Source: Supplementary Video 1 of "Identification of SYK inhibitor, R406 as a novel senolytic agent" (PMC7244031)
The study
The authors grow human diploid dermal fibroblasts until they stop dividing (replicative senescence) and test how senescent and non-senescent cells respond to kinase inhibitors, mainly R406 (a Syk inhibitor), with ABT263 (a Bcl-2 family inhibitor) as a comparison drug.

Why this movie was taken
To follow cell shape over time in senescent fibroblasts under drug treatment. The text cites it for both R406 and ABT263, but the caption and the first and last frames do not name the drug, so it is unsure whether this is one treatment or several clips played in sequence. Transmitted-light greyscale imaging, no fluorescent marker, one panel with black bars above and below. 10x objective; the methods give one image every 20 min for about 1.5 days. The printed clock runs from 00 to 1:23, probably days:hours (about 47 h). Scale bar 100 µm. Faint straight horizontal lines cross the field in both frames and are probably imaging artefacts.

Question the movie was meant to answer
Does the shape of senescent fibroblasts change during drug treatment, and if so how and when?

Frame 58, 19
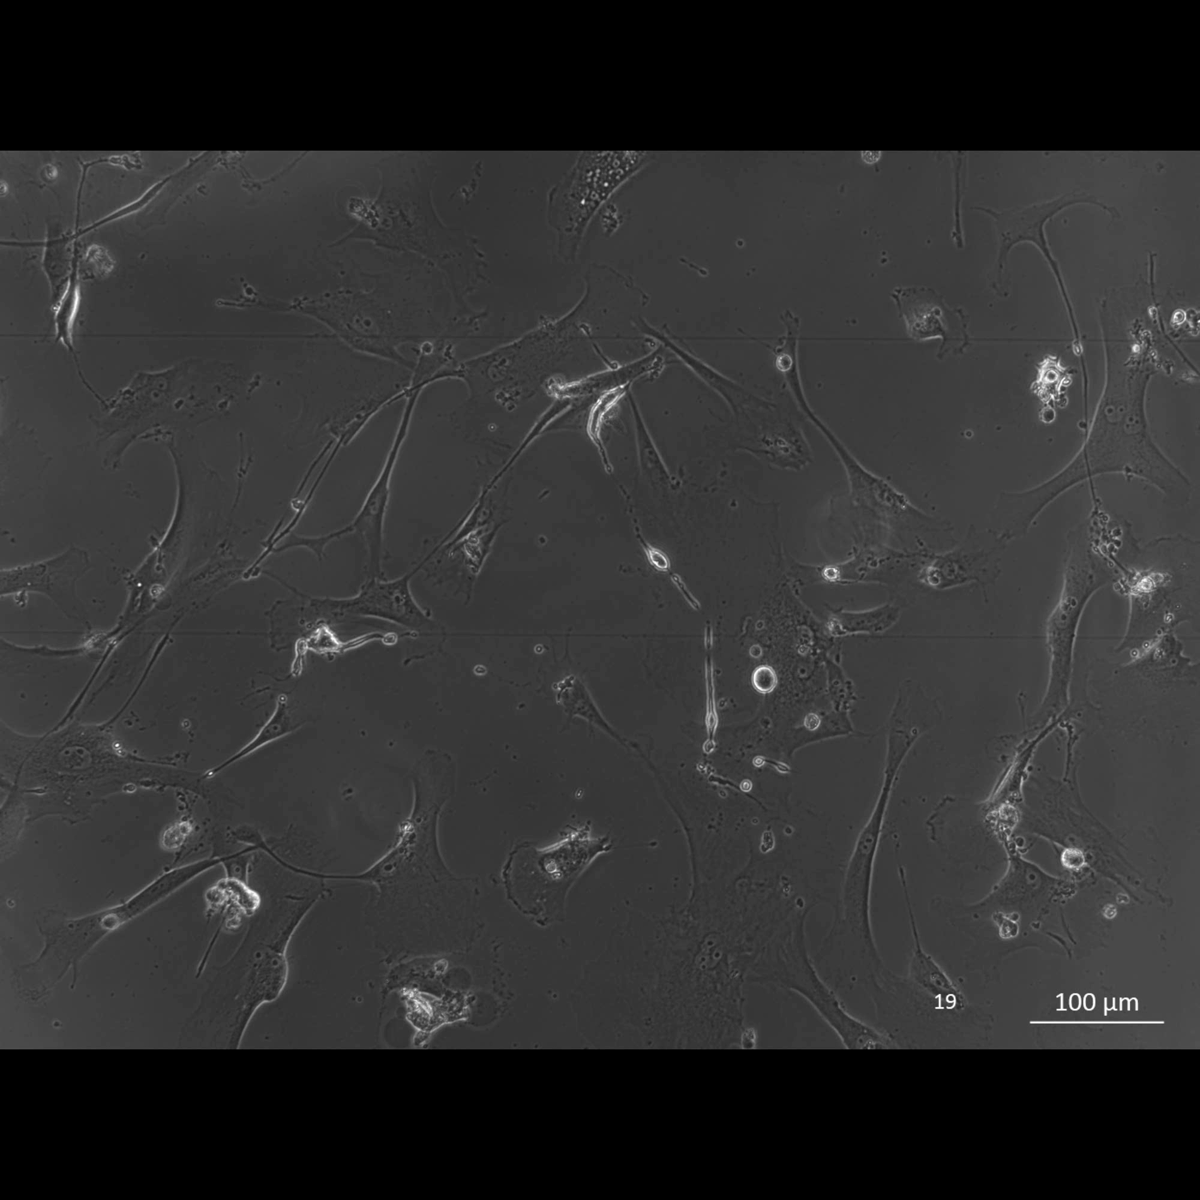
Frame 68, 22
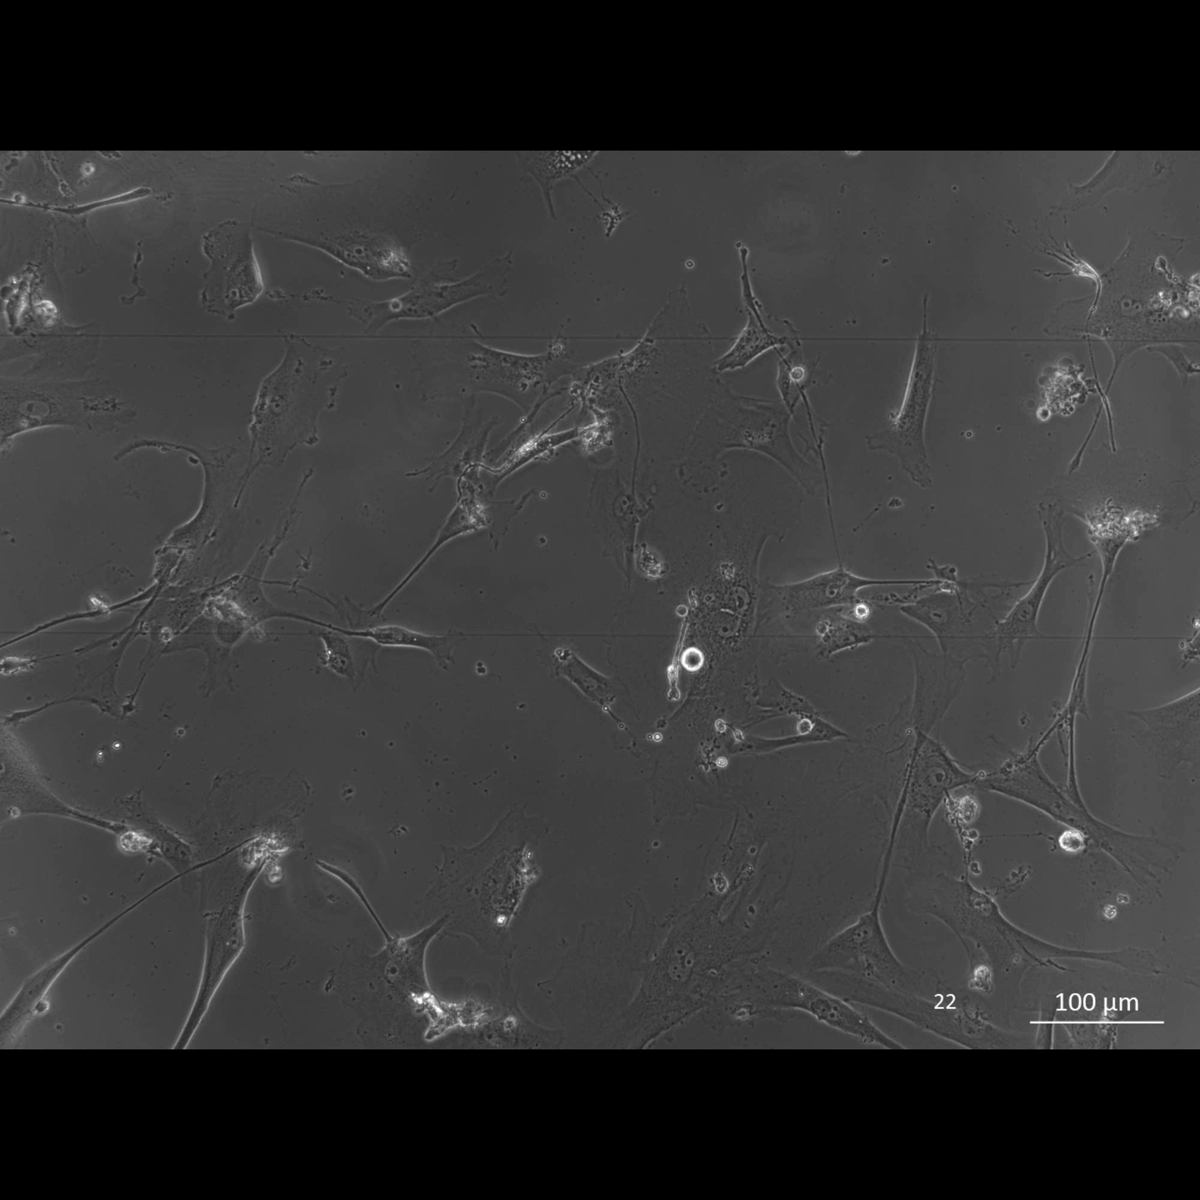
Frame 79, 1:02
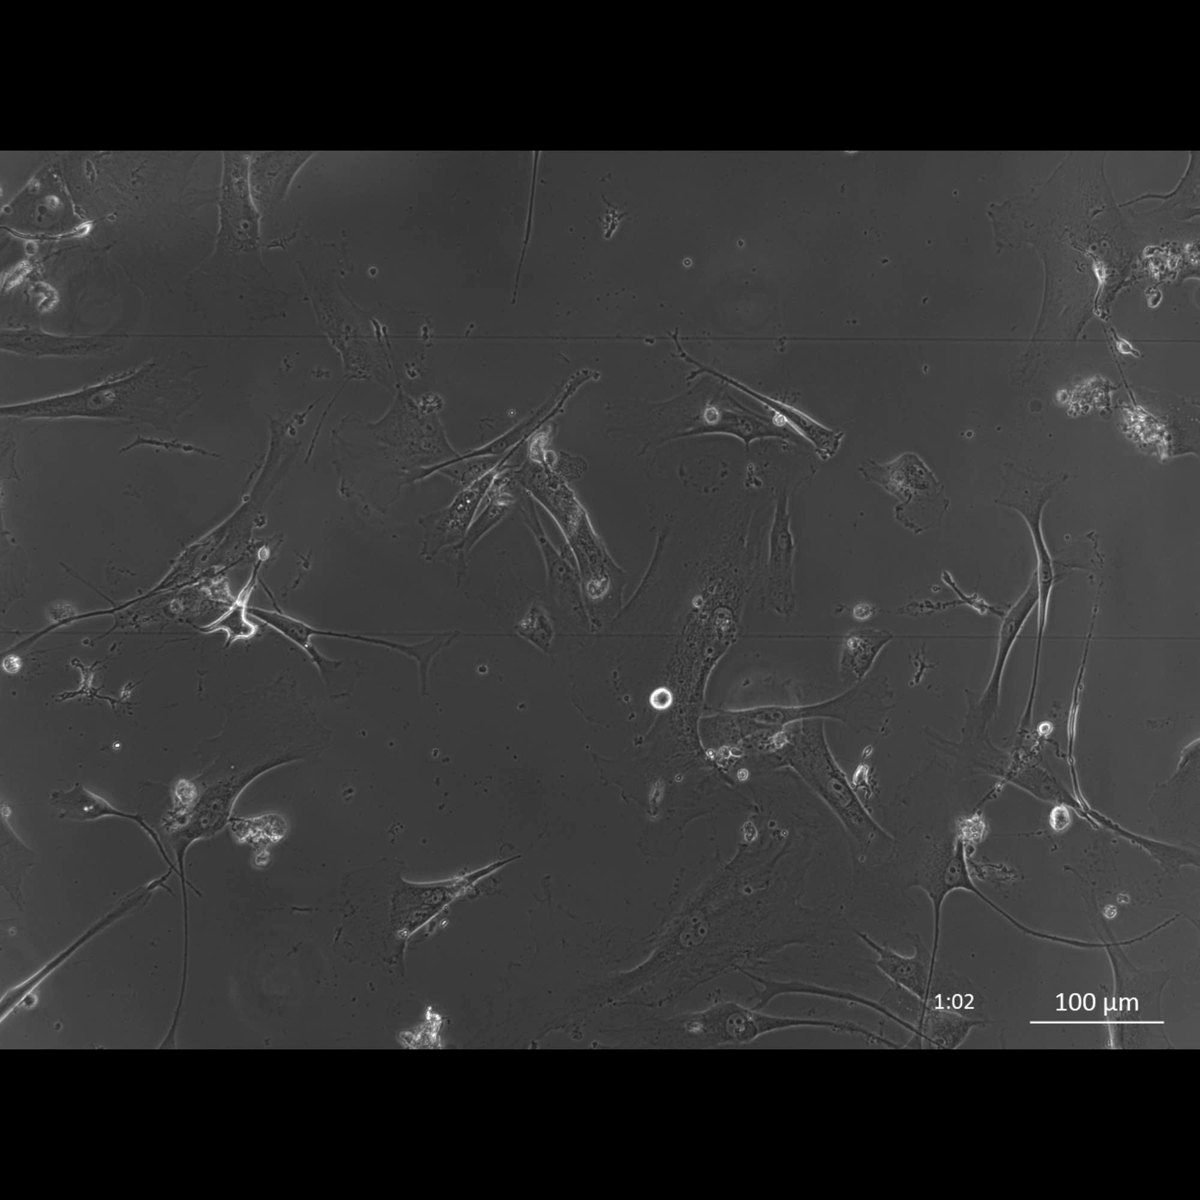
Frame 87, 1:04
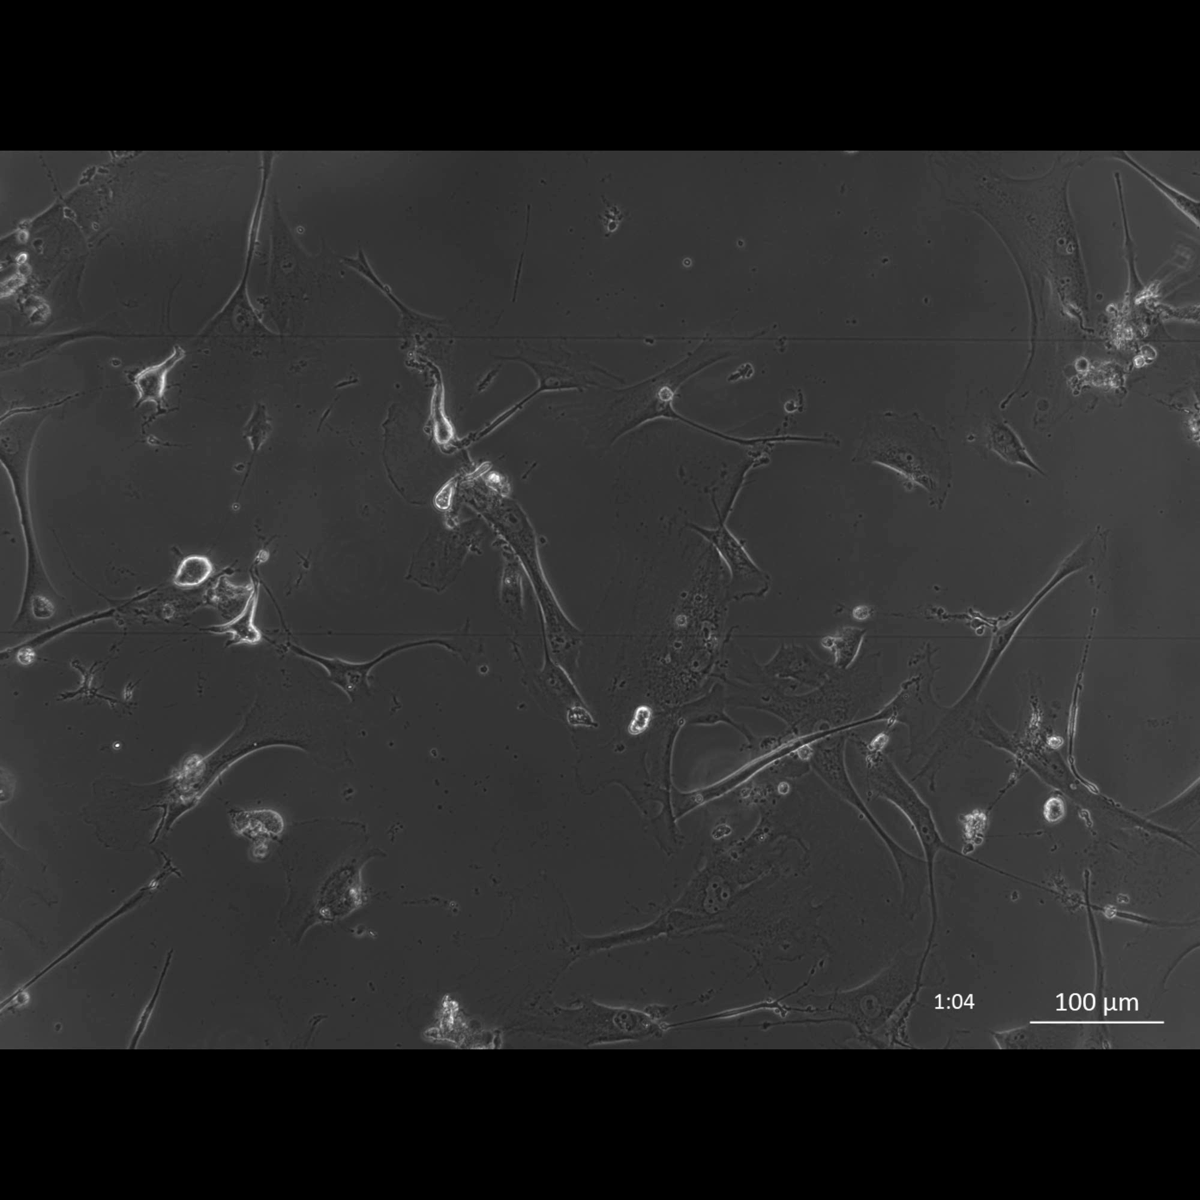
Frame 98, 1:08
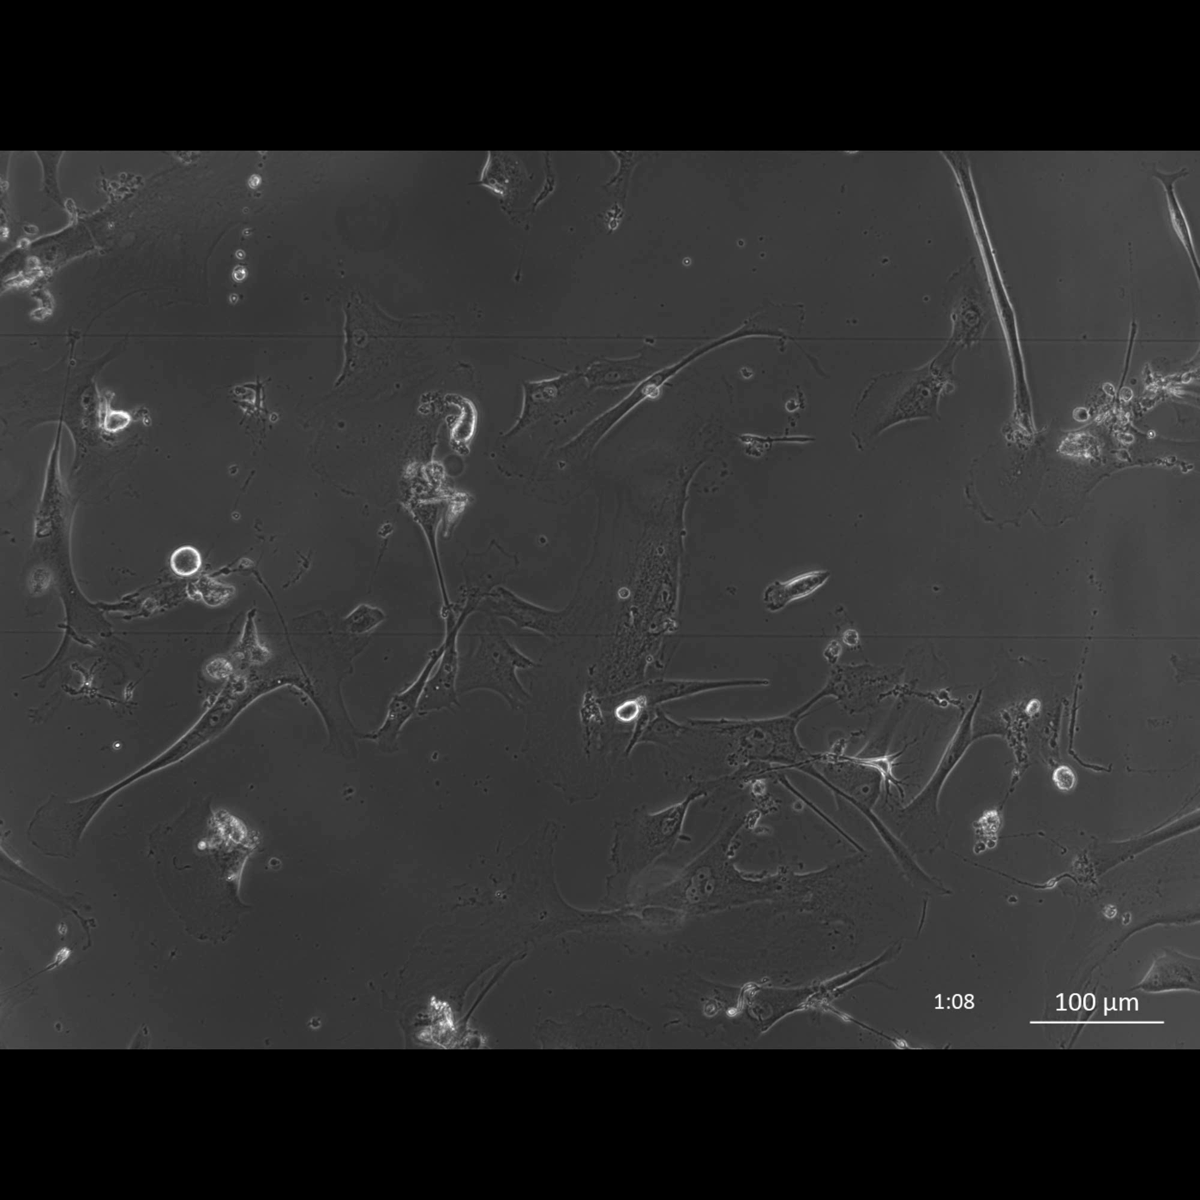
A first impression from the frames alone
Fairly uniform delay of about 3-5 h from contraction to abrupt lysis, although collapses are scattered over two days. Frames: several cells contract to bright, smooth-edged forms, hold that outline for hours, then turn dull and granular, often with round bubbles, within one or two intervals (14 to 18 at the bottom edge; 1:01 to 1:06 in the left cluster; 1:11 to 1:15 at upper right; about 1:17 to 1:21 at lower centre). Knowledge: apoptotic cells without phagocytes commonly lyse later. Inference: entry into death is random from cell to cell, but what follows runs on a clock (ATP run-down or caspase-driven membrane rupture). The spread is real: the spiky star right of centre lysed in under 3 h, and the lower-left branched remnant stayed smooth for longer.

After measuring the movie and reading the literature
Many shrivelled senescent cells burst about four hours later
In a film of ageing skin cells, 14 of the 18 shrivelled cells or pieces that could be timed kept their shape for 3.3 to 5.7 hours and then appeared to burst, usually within 20 minutes, although they had shrivelled at very different times; the other four lasted eight hours or more.

The decisive tests are missing. These are transmitted-light movies with no death dye, caspase reporter or labelled vehicle, so what follows is about shape, with cause untested.

In the main movie a flat fibroblast contracts within one or two frames to a bright form, often leaving retraction fibres, and then hardly changes outline for hours. It then loses its bright halo, usually within one 20-minute interval, and becomes dull and granular, often with round blisters. All four of the first reader's examples hold: 4.0, 4.7, 4.3 and 4.0 h. A whole-field survey added ten like them. For these fourteen the wait is 4.24 +/- 0.66 h, while contraction times span 2 to 41 h with no correlation between the two (r=0.11). Halo traces put the sharpest loss on my burst frame in 11 of 11 traceable cells.

But only 14 of 18 timed objects behave this way. One cell took 8 h, and a ball, a snake-like piece and a free ring lasted 8 h to beyond 20 h. Taken together at minimum values the CV is 0.78, larger than the 0.45 of the contraction times, though the spread in hours is smaller. Lower-left remnants lasting about 7-12 h and a top-edge cell near 6 h were not timed and also count against uniformity. Which corpses keep the interval was decided after seeing them. Four of 14 contractions fall on frame 55, beside the largest between-frame change, so a shared disturbance is possible there; the other ten give 4.33 h.

The sequence recurs in both other movies, at about 5 h in s005 (two events) and 6.0-8.7 h in s003 (four events). Thus 3-5 h is not a general constant. The difference from s003 (p=0.003) compares one unlabelled field with another. s003 fits R406 because cells round early, but many respread.

Ordinary secondary necrosis explains this best: apoptosis starts at variable times and an unengulfed corpse later ruptures. The paper's annexin V and caspase data are population endpoints, with PARP-1 cleavage unchanged. A dedicated clock, ATP run-down, gasdermin E and NINJ1 are all untested.

The paper gives only when shrinkage starts, in the parts I read; images of Figures 1 and 3-7 were not opened. The nearest paper opened (PMC10657445) already makes rupture a separate step after caspase-3. What may be new is the per-cell interval in 14 of 18 timed senescent objects: a modest case of a known process.

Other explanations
1. Selection: the uniformity partly reflects which objects could be scored (about 35% that a blinded census would lose much of it). For: 4 of 18 and the untimed remnants are longer; the subset is post hoc. Against: ten survey cells match the four named ones.

2. Shared disturbance near 18 h (under 10% as full explanation). For: 4 of 14 onsets at frame 55, the bottom cell bursts at 55, correlation dip. Against: the 10 others give the same lag.

3. Primary lytic death (about 10%). For: no caspase reporter, PARP-1 unchanged. Against: shrinkage precedes blistering by hours.

4. Loss of adhesion with later detachment (about 10%). For: several rounded cells in s003 respread. Against: none of the 14 was seen to respread and the remains stay in place, granular.

5. Focus or brightness artefact (under 3%). Against: events occur at different frames while neighbours stay sharp.

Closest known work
Nearest opened: PMC10657445 (passages). NINJ1 and GSDME act downstream of caspase-3 in MEFs on etoposide and govern later membrane permeabilisation. Same: rupture is a separate late step. Differs: population dye uptake and LDH in the passages read, not per-cell intervals, not senescent cells.

PMC13631255 (passages): calcium influx delays secondary necrosis in BMDM and Jurkat cells. Same: the interval can be regulated. Differs: lysis read at 10 h, no single-cell lag.

PMC6994697 (passages): label-free imaging of shrinkage, blebbing and post-apoptotic membrane failure. Differs: no interval or senolytic found.

PMC12697764 opened but no matching passage, so effectively unread. PMC9754625, PMC12401683, PMC5752838: abstracts only.

From memory, untested: variable time to mitochondrial permeabilisation followed by rapid invariant execution.

Left as new: a per-cell contraction-to-lysis time in senescent dermal fibroblasts (14 of 18 at 3.3-5.7 h). My search was short, so absence in print is not established.

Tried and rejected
Automatic bright-object tracks merged neighbours and debris, so were not used as lags. The first trace script crashed on one seed; the rerun traced 11 of 12. Uniform lag for all corpses: rejected, CV 0.78 for all 18. Fully random onsets: doubtful because of frame 55. Whole-pixel stage jump at frame 55: not found; the correlation dip is unexplained. Early rounding in s003 as death: rejected, many respread. A restriction to non-rounded corpses, used in my first draft, is dropped as a rule because O and N do not fit it. Fast 'star': not confirmed at the place checked.

